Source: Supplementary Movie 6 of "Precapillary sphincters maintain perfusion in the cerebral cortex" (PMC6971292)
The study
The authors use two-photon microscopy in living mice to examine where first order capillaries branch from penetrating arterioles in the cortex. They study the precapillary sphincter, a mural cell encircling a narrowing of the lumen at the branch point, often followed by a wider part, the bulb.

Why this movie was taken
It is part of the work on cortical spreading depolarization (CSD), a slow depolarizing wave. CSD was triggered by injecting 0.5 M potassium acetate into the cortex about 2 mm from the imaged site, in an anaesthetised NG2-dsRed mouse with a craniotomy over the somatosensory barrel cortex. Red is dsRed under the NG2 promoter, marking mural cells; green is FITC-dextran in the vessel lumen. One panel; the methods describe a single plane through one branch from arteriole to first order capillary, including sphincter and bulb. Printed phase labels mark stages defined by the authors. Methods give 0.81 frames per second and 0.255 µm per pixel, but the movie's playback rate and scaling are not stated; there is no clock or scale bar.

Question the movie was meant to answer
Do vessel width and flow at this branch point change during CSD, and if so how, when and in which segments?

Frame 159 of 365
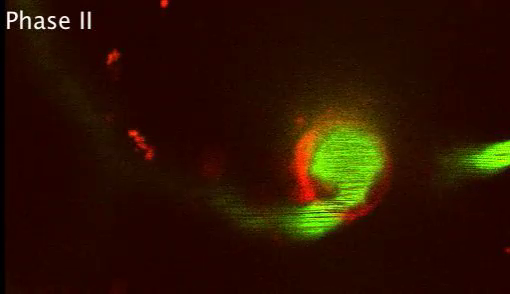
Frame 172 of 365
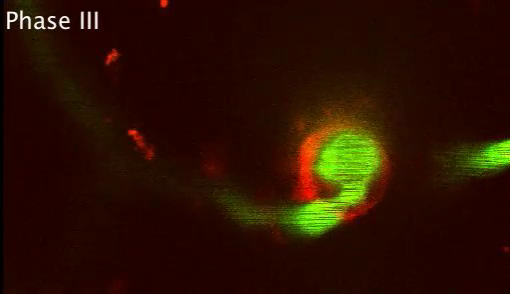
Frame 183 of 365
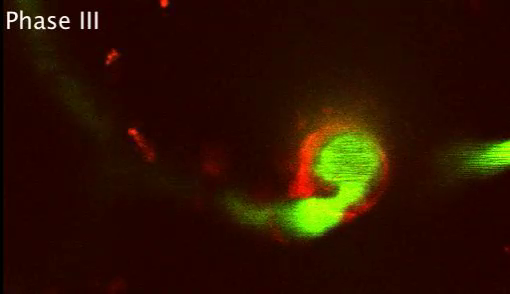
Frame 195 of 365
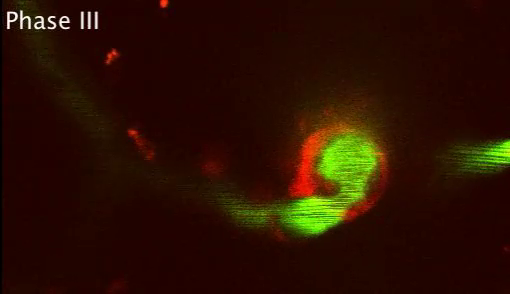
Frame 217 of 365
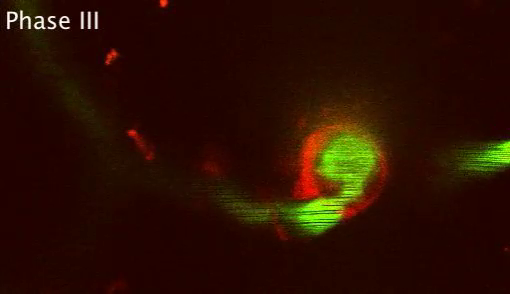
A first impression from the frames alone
The red-cell stoppage has two different states, so one cell stuck in the neck does not explain all of it. Frames: from about 176 to 182 the neck is dim and streak-free while a few thick, steep streaks cross the bulb (177). From 183 to 190 neck, bulb and near capillary are all smooth and dextran-bright, while the arteriole keeps fine streaks and the boundary lies at the neck's mouth (183, 188). Red cells are back by 195 without the neck widening. Inference: a dextran-excluding cell in the neck fits the dim state but cannot still fill the neck once it is plasma-bright. In the second state the filter must sit at the ostium, admitting plasma but not red cells, or a stagnant plasma column fills the branch. A slowly deforming leukocyte, a red-cell cluster moving back to the mouth, or plasma skimming at a low-flow inlet are all possible. Known: branches with low flow can receive plasma with few red cells.

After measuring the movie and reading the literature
A blockage seems to jump from sphincter downstream
In one branch after a spreading depolarization, a cell-sized dark shadow left the narrow neck of the vessel and, within about a second, a similar shadow appeared about 40 micrometres further along, with clear plasma standing still between it and the arteriole for about eight seconds.

Untested first: the move between the two sites was not imaged, the body is unlabelled, zero flow is inferred, and there is one event in one branch (0 of 3 other movies opened show it).

The two states that the first reader described are real, but the missing piece lies further downstream than the reader looked. The movie repeats every sixth frame, so the dim state (176-182) is six real frames and the bright state (183-190) seven, about 7 and 9 s at the stated rate. In the dim state, 6 of 6 frames, the neck loses about a third to a half of its dextran signal, without a step in the arteriole or right-hand vessel. Tilted streaks still cross the bulb, so red cells still pass. This fits a body partly filling the neck, although single late frames reach similar neck dimming.

At 183 the neck brightens and streaks vanish from neck, bulb and near capillary, while the arteriole keeps its own. In 7 of 7 frames a dark segment, 6-7 µm long, now sits about 48 µm along the vessel, some 40 µm past the neck, with brighter vessel beyond it. No frame outside the event reaches that gap ratio. The distal vessel is normal in 183 and dimmer from 184. At 191 the segment is gone, the gap overshoots, distal signal and streaks return, and the neck has not widened.

The simplest reading is one body that squeezes through the neck, jams in the capillary and holds a stagnant plasma column behind it. The reader was right that a cell staying in the neck cannot explain state 2, and listed a stagnant column as an option. The ostium filter is not required and fits poorly, since a leak should carry plasma onward. A complete out-of-plane block at the mouth with a parked red-cell train remains a serious rival; Movie 4, where the neck stays dark and plasma fills the capillary beyond, shows that sphincter blocks do occur.

Against my reading: the two shadows differ in depth of dip, a 0.9 px shift coincides with state 2, the capillary stays bright after release, and it is unclear why red cells did not follow the body. Leukocyte is a guess from size and behaviour.

The paper reports blood-cell stalls at the sphincter in phase III, and its reply to reviewers cites 'Supplementary video 6'; Fig. 6 plots only diameters and resistance. Plugging near pericytes is known. What is left as new is the second, downstream site in this one event.

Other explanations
A. Ostium filter passing plasma but not red cells (first reader), 0.12. For: Movie 4 shows streak-free plasma beyond a block at the sphincter; the boundary sits at the mouth. Against: a leak should push plasma past 48 µm, but the column end hardly moves and the distal vessel darkens.
B. Complete out-of-plane block at the ostium with the tail of the last red-cell train parked downstream, 0.2. For: also gives a stagnant column with a fixed end; the state 1 body could have left the plane; Movie 4 frame 129 shows a dark break in the capillary beside a newly plasma-filled bulb, as a departing red-cell train would. Against: plasma must enter for about 40 µm and then seal within a frame; intensity recovers just beyond a body-sized segment. Not excluded.
C. Two separate bodies, 0.07. Needs coincidence within one frame; not excluded.
D. Focal constriction near the dim NG2-positive body, 0.04 alone. On and off each within about 1.2 s is too fast, and the red signal changes little (its peak lay at the edge of the search window, so distance to the plug is only at least about 13-17 px, 3-4 µm).
E. Focus step, splice or display artefact, 0.02. A 0.9 px shift coincides, but puncta, right-hand vessel and arteriole show no step. Saturation affects bulb brightness, not streak loss.

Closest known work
Nearest: PMC6971292 (source, opened): same branch type and CSD, RBC stalls at the sphincter. Left as new: a second, downstream arrest site and a trapped plasma column, in one event.
PMC11537984 (opened, passages): leukocytes and red cells stall brain capillaries near pericyte somata in Alzheimer model mice; stalled neutrophils exceed the lumen. Same kind of plug; no CSD or sphincter-to-capillary move in the passages read.
PMC12340613 (opened, passages): brief stalls; notes downstream occlusion can disturb hematocrit by phase separation. No CSD or sphincter case seen.
PMC10495839 (opened, passages): short and long stalls by fast imaging; neutrophils suggested for long ones.
PMC8962364 (opened, one passage): leukocyte plugging contributes to stalling.
PMC12634987 (opened, passages): sphincters in adult and aged mice; no stall passage found.
PMC8395146 (opening of abstract in search only, not opened): leukocyte plugging after subarachnoid haemorrhage.
Eight searches covered titles and abstracts of openly licensed papers only, so absence is weak evidence.

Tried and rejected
Frame repeats: found (every 6th) and removed; they do not create the event. Focus or splice: no step in puncta or control vessels, though a 0.9 px shift coincides. Matching red-cell loss in the arteriole: not found. Neck narrowing in state 2 or widening at release: width does not explain either. Neck dimming alone is not unique: single late phase III frames reach 0.57-0.63 on the neck measure, against 0.46-0.66 in state 1, so state 1 is marked by six frames in a row and by what follows, not by depth. Red/green ratio of the neck body (0.85 against 0.62): not usable for cell identity because of bleed-through and surrounding dsRed. Streak slope as velocity: not used, line time and cropping uncertain.

